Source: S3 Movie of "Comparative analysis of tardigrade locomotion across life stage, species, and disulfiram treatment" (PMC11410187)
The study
The authors film single tardigrades walking freely on agarose, track their paths with Python scripts, and score when each of the eight legs is on the surface (stance) or lifted (swing). They compare adults with juveniles, two kinds of tardigrade, and drug-treated animals with controls.

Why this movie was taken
It belongs to the drug experiment. Large adult Hypsibius exemplaris with green, algae-filled guts were kept for 24 h in 1.1 µM disulfiram (controls: 1% DMSO), then filmed in water on 2% agarose. Disulfiram inhibits several metal-containing enzymes and was chosen for its potential to affect nervous system function broadly. The view is a colour light-microscope image (inverted microscope, 10X objective) with no fluorescent marker. Videos were originally recorded at 33 frames per second; this file repeats frames, so its playback speed is uncertain. The two frames seen have one panel, no clock, label or scale bar; black corners suggest rotated crops. Whether several clips or animals are joined is not stated. Untreated adults measured 192–326 µm.

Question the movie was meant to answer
How do the individual legs move during stepping in a disulfiram-treated tardigrade?

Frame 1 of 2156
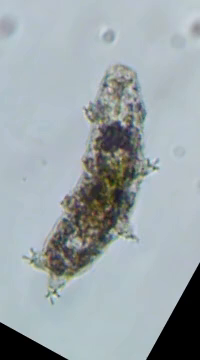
The system is a tardigrade's walking apparatus: eight soft, unjointed legs, each ending in claws, attached to a flexible, fluid-filled body. Tardigrade muscles are small bundles, often single cells, anchored to the cuticle. They retract and swing the legs, while body fluid pressure helps re-extend them. A brain and a ventral chain of four ganglia, roughly one per leg pair, drive these muscles. In untreated tardigrades, the front three pairs step in coordinated sequences, and the rear pair mostly grips and steers. The experiment asks whether stance and swing timing survives 24 h in disulfiram, which could disturb neural signalling by inhibiting metal-containing enzymes.

This adult is well fed, with green-brown algal food in its midgut and granular material, probably including storage cells, packed around it. The paler, tapering end is the head. The trunk curves gently. On the outer side of the bend, the second and third legs reach outward with claws spread. On the inner side the first leg shows its claws, while the second and third are short stubs, either retracted or pointing toward or away from the viewer. Both rear legs are extended with claws splayed. The animal holds its shape rather than contracting into a tun, but one frame cannot show which claws bear load or whether it is walking.

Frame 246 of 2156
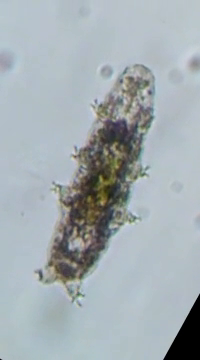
The treated animal is walking in bursts: it advances about a seventh of a body length past fixed specks as its trunk straightens. Almost all of that comes in two pulses, each starting as the outer rear leg lets go, with a near halt between them. The rear grip may hold the body back until it is released, or the pull of the trunk may free the claws. Against the specks, each extended claw set stays put while the body moves over it, marking real stance. This resolves the earlier doubt about which claws grip.

On the outer side of the bend, the third leg steps first, then the second, and then the first leg's claws emerge. The third leg then retracts and re-plants about a tenth of a body length further on. That rear-to-front wave matches freely walking untreated Hypsibius exemplaris (PMC8427173), so the ganglia are probably still passing the stepping rhythm forward. On the inner side, the legs are placed in the reverse order, first, second and then third, but steps hidden under the body could explain this.

The outer rear leg steps twice; the inner one holds its grip throughout and has just let go, its claws drawn in. Any drug effect needs controls.

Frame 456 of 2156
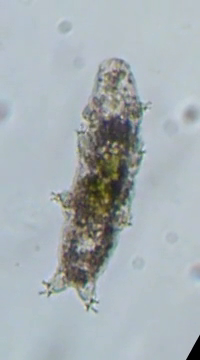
The treated animal is now walking steadily, advancing about a quarter of a body length while its trunk turns roughly 10° toward the inner side of its original bend. Progress is slow until the rear legs let go one after the other, then quicker, so pulsed movement continues.

On that inner side the second leg steps, and the third leg grips while the trunk passes over it, swings about a sixth of a body length forward, and grips again; the second leg then steps again. On the outer side, the second then first legs step, followed by the third, a small shift of the second, and the first again. Both sides now run from the third leg forward, which weakens the earlier hint of a reversed order on the inner side; that was probably hidden steps. The ganglia therefore probably still pass their rhythm forward on both sides.

The rear legs take shorter, more frequent steps in strict alternation, one holding while the other is re-placed. This probably preserves a constant rear grip. Each third leg lets go almost together with the rear leg of the opposite side, so coupling also seems to run diagonally. The inner first leg is mostly a clawless stub, perhaps folded beneath the body. Whether disulfiram alters this timing still requires controls.

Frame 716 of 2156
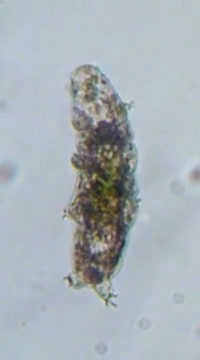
The treated animal keeps walking and then turns its head toward the original inner side, renewing the bend it had straightened out of. It advances about a quarter of a body length in total. Midway through, all third and rear claws hold while the front end swings sideways, the inner first leg lets go, and the outer first leg re-plants along the new heading. Longitudinal muscles on the concave side probably shorten against this anchor. Forward progress briefly stops, then resumes quickly.

On the inner side, the third leg swings about a sixth of a body length, then the first reaches out with claws spread, and only after that does the second re-plant. That first leg is therefore not a permanent stub, as my last note could suggest. The outer side steps in the same order, third, first, second. Both sides still start from the third leg, but this is not a simple rear-to-front wave, and it appears before the turn. Rear legs alternate in shorter steps, pausing only during the turn, and each third leg again lets go together with the opposite rear leg.

The nervous system thus still combines stepping with steering after disulfiram, though subtler timing changes would need controls.

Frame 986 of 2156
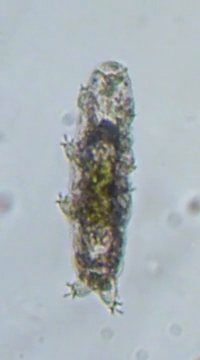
The treated animal undoes its turn, then resumes forward walking. Its head swings back toward the original outer side by about a tenth of a body length and the trunk straightens, while both third legs and, after one re-plants, both rear legs grip. The longitudinal muscles opposite those used for the earlier turn probably shorten now, and the sweep may be a brief sampling of direction. Progress is slow during the swing and faster afterward, totalling about an eighth of a body length.

On the outer side, the second leg is placed, then the first steps, and finally the third. The first leg there keeps its grip while the head swings toward it. On the inner side, the first leg reaches out early and is re-placed more than once. The third swings about a fifth of a body length, and the second follows. The third legs swing one after the other and the rear legs still alternate, so coupling between left and right nerve circuits probably persists. This sequence gives no clear sign of disrupted coordination.

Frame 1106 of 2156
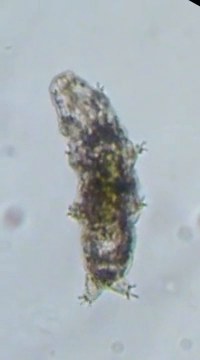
The treated animal takes a few more steps, then stops and makes its sharpest turn yet, again toward the original inner side. Its rear end advances only about 6% of a body length. On the side facing away from the coming turn, the third leg grips while the second and then the first leg swing forward, by about a ninth and a seventh of a body length, continuing the rear-to-front wave. One rear leg also steps once while its partner holds.

The front third of the trunk then bends abruptly, carrying the head sideways by about a fifth of a body length before slowing. Both third and both rear legs stay planted, and so does the second leg on the convex side. Longitudinal muscles on the concave side probably shorten against this anchor. Both first legs leave their footholds, and the convex-side one re-plants along the new heading. As in the earlier turn, the anterior segments are redirected while the posterior ones hold, so segment-by-segment control apparently persists after disulfiram.

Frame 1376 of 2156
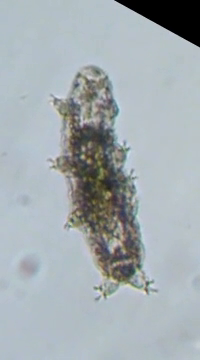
The treated animal commits to its sharp turn: the trunk straightens behind the redirected head and walking resumes, advancing about a quarter of a body length.

On the side that was convex, the second leg is re-planted first, just behind the already placed first leg. The third then swings about a sixth of a body length, followed by the first, the second and the first again, and the third swings once more near the end. On the concave side, the first leg regains a foothold, then the third steps about a sixth of a body length before the second and first re-plant. The third legs swing one after the other while at least one grips, and after both rear legs re-plant early on, they alternate again. The nerve circuits thus probably restart a rear-to-front rhythm on the concave side, while the order on the convex side is mixed, perhaps because those legs have a longer path around the bend. Left-right alternation shows no obvious loss under disulfiram.

At the end, forward travel nearly stops and the head bends back toward the formerly convex side. The second, third and rear claws hold, but the first leg inside this new bend lifts, as in the last turn. Freeing that leg probably lets the longitudinal muscles on that side bend the front.

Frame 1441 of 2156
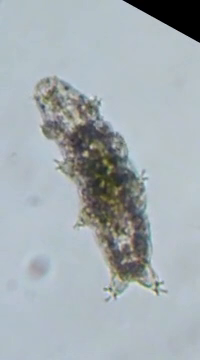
The treated animal abandons the bend it had just begun and swings its head back the other way, toward the same side as its earlier turns, steering with its front end while the rest anchors. The head stays nearly in line while the first leg on the inside of the new bend pulls in its claws. The head then swings quickly and slows, ending about a fifth of a body length to the side. It also draws back slightly before reaching forward again, so the longitudinal muscles probably shorten more strongly on the inner side, then relax as the front re-extends.

Both third legs, both rear legs and the inner second leg keep their footholds. On the outer side, the first leg emerges late in the swing and spreads its claws along the new heading. Only then does the second leg lift, from just ahead of the planted third. The second follows the first here, so this looks like the front legs catching up with the new heading rather than a rear-to-front wave starting from the third. The rear legs stretch and the trunk starts forward. The repeated sequence of holding, bending and re-placing the front legs suggests that steering control persists after disulfiram.

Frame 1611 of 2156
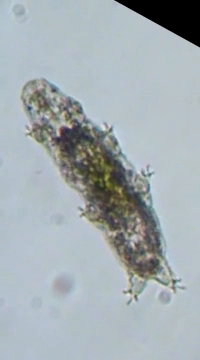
The treated animal deepens its turn before walking on. The head moves quickly by another eighth of a body length while both third and both rear legs grip. The outer second leg comes down first, just as the first lets go, and the first then re-plants ahead of it along the new heading, probably giving the bent front end new holds.

The trunk then straightens as the animal advances, the front moving farther than the rear. The rear legs re-plant one after the other, each while its partner holds. On the inner side the second leg draws in, the third swings about a sixth of a body length, and the first emerges with claws spread while the second stays withdrawn. On the outer side the first leg withdraws, the second steps, and the third follows last. That order departs from the rear-to-front wave, perhaps because the second leg is correcting its foothold after the turn. The third legs still swing in turn, so left-right coupling probably persists. One irregular sequence is not evidence of a disulfiram effect.

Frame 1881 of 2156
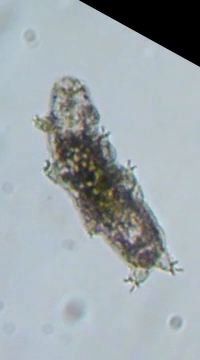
The treated animal walks on, then stops and steers its front end the opposite way. Its rear advances about a sixth of a body length, quickly at first and then slowly.

On the outer side of the last turn, the first leg emerges and grips, then the second and third step by about an eighth and a sixth of a body length. This front-to-rear order recurs, so correcting one foothold, as I suggested last time, explains it less well. Hidden steps, or altered phase after turning, remain possible. On the other side, the second leg reaches out and later re-plants while the third holds. The rear legs re-plant, then step again one at a time.

The head then swings about a sixth of a body length toward the former outer side, against planted third and rear legs. The first leg inside the bend lets go, probably allowing the longitudinal muscles there to shorten. The opposite first leg reaches out, and the second draws in its claws. Steering control persists, but whether disulfiram alters step order needs controls.

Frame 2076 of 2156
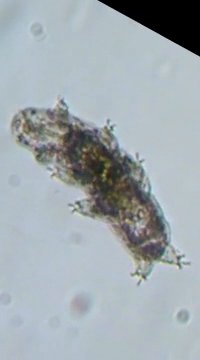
The treated animal abandons its latest turn and swings its head back the opposite way, toward the side it has favoured in every earlier turn, without walking on. The abandoned turn was probably a brief sampling of direction, as I guessed for an earlier sweep. The head travels nearly two-fifths of a body length: almost still at first, then a rapid sweep, a pause and a second push. Both rear legs hold throughout, and both third legs hold until the second push is fading, while the rear of the trunk stays in place.

On the newly concave side, the second leg re-extends its claws, then the first lets go as the sweep begins, probably freeing the front for longitudinal muscle shortening. The opposite first leg emerges before the sweep, withdraws and re-plants further along the new heading.

Only as the second push fades does the concave-side third leg swing forward about an eighth of a body length. Stepping is probably restarting there, but no following wave is visible yet. Anchoring and steering therefore remain coordinated under disulfiram.

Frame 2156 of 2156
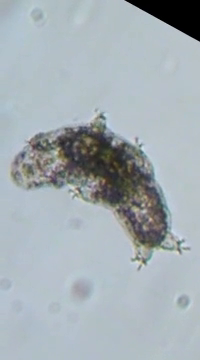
The treated animal ends the movie by deepening its turn rather than walking on. The head sweeps about a quarter of a body length farther toward the concave side, fast at first and then slowing almost to a stop, until it points roughly 55° away from the rear of the trunk. Both rear and both third legs keep their footholds, probably anchoring continued longitudinal muscle shortening on the inner side.

The concave-side third leg's new foothold becomes part of this anchor. The second leg ahead of it loses its hold and withdraws out of sight, which could be the next step of a rear-to-front wave or simply freeing the bend. On the convex side, the second leg keeps gripping, its claws shifting by only a few percent of a body length; the first withdraws, re-plants along the new heading, and withdraws again.

After disulfiram, this animal can still anchor, steer and swing individual legs, but subtler timing effects require controls.

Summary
A tardigrade walks by retracting and swinging soft legs with small muscles, gripping with claws, and re-extending legs with help from body-fluid pressure. A brain and four ventral ganglia drive these muscles. Playback speed is uncertain, so times are frame numbers.

From 1 to 456 this treated adult walks forward while planted claws hold still and the trunk passes over them. The front three leg pairs mostly step from rear to front, and the rear legs take shorter, alternating steps. Travel is pulsed: the trunk moves about two and a half times faster than average just as a rear leg lets go. Between 456 and 986 it turns its head toward the inner side of its original bend, undoes that turn and walks on. It bends sharply to the same side by 1106 and advances about a quarter of a body length by 1376, with a brief head deflection the other way at the end. It abandons that deflection, turns again to the favoured side (1390–1490) and walks on. A second opposite deflection (1815–1920) is also abandoned, and the animal ends strongly curved to the favoured side (1945–2156). In each turn the third and rear legs mainly hold while the front bends, probably through longitudinal muscle shortening on the concave side.

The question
The movie answers partly. Each visible leg alternates between planted stance and a forward swing. Third legs swing about a tenth to a fifth of a body length, one side after the other. Rear legs move about a tenth of a body length, usually one holding while the other moves. In straight walking each third leg lets go within about eight frames of the opposite rear leg (320–570). The order of the front three legs varies: rear to front (most of 1–456, and one side at 986–1106 and 1106–1376), third-first-second (both sides, 500–640), and front to rear (one side, 1505–1755). First legs often let go and re-plant during turns.

Legs hidden beneath the body, and the uncertain playback speed, prevent complete step timing. One treated animal without a control cannot show whether disulfiram changed stepping; it shows only that walking and steering remain possible.

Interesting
1. The first leg inside a bend lets go in six of seven head swings (around 640, 1065, 1335, 1385, 1820 and 1945, but not 760–805) while third and rear legs hold. Steering may release front segments separately from the rear anchor. The pattern is fairly certain, the neural cause is not. Scoring release against bend onset in many animals, then ablating single ganglia, would test it.

2. Every lasting turn goes to the same side: the rear of the trunk rotates about 65° in all, while three opposite head swings (760–805, 1335–1390, 1815–1880) are undone before the trunk follows. The animal may sample direction with its head but keep a turning bias. A cue in the dish, unequal traction or an uneven drug effect could also explain it. The pattern is certain in this animal, the cause is not. Comparing turn direction in many treated and control animals, in uniform surroundings, would test it.

3. Forward pulses begin as rear legs let go. The rear grip may brake the body until released, or the front legs may pull the rear claws free. Confidence in the timing is high, in the cause low. Measuring trunk stretch just before release, or removing rear-leg grip on softer agarose, would separate these.

4. The legs on one side sometimes step from front to rear after turns (1505–1755), but order already departs from a simple wave during straight walking (500–640). Turning alone is therefore not the explanation; phase drift between ganglia or hidden steps may be. Filming from below, with all eight legs scored in treated and control animals, would test it.

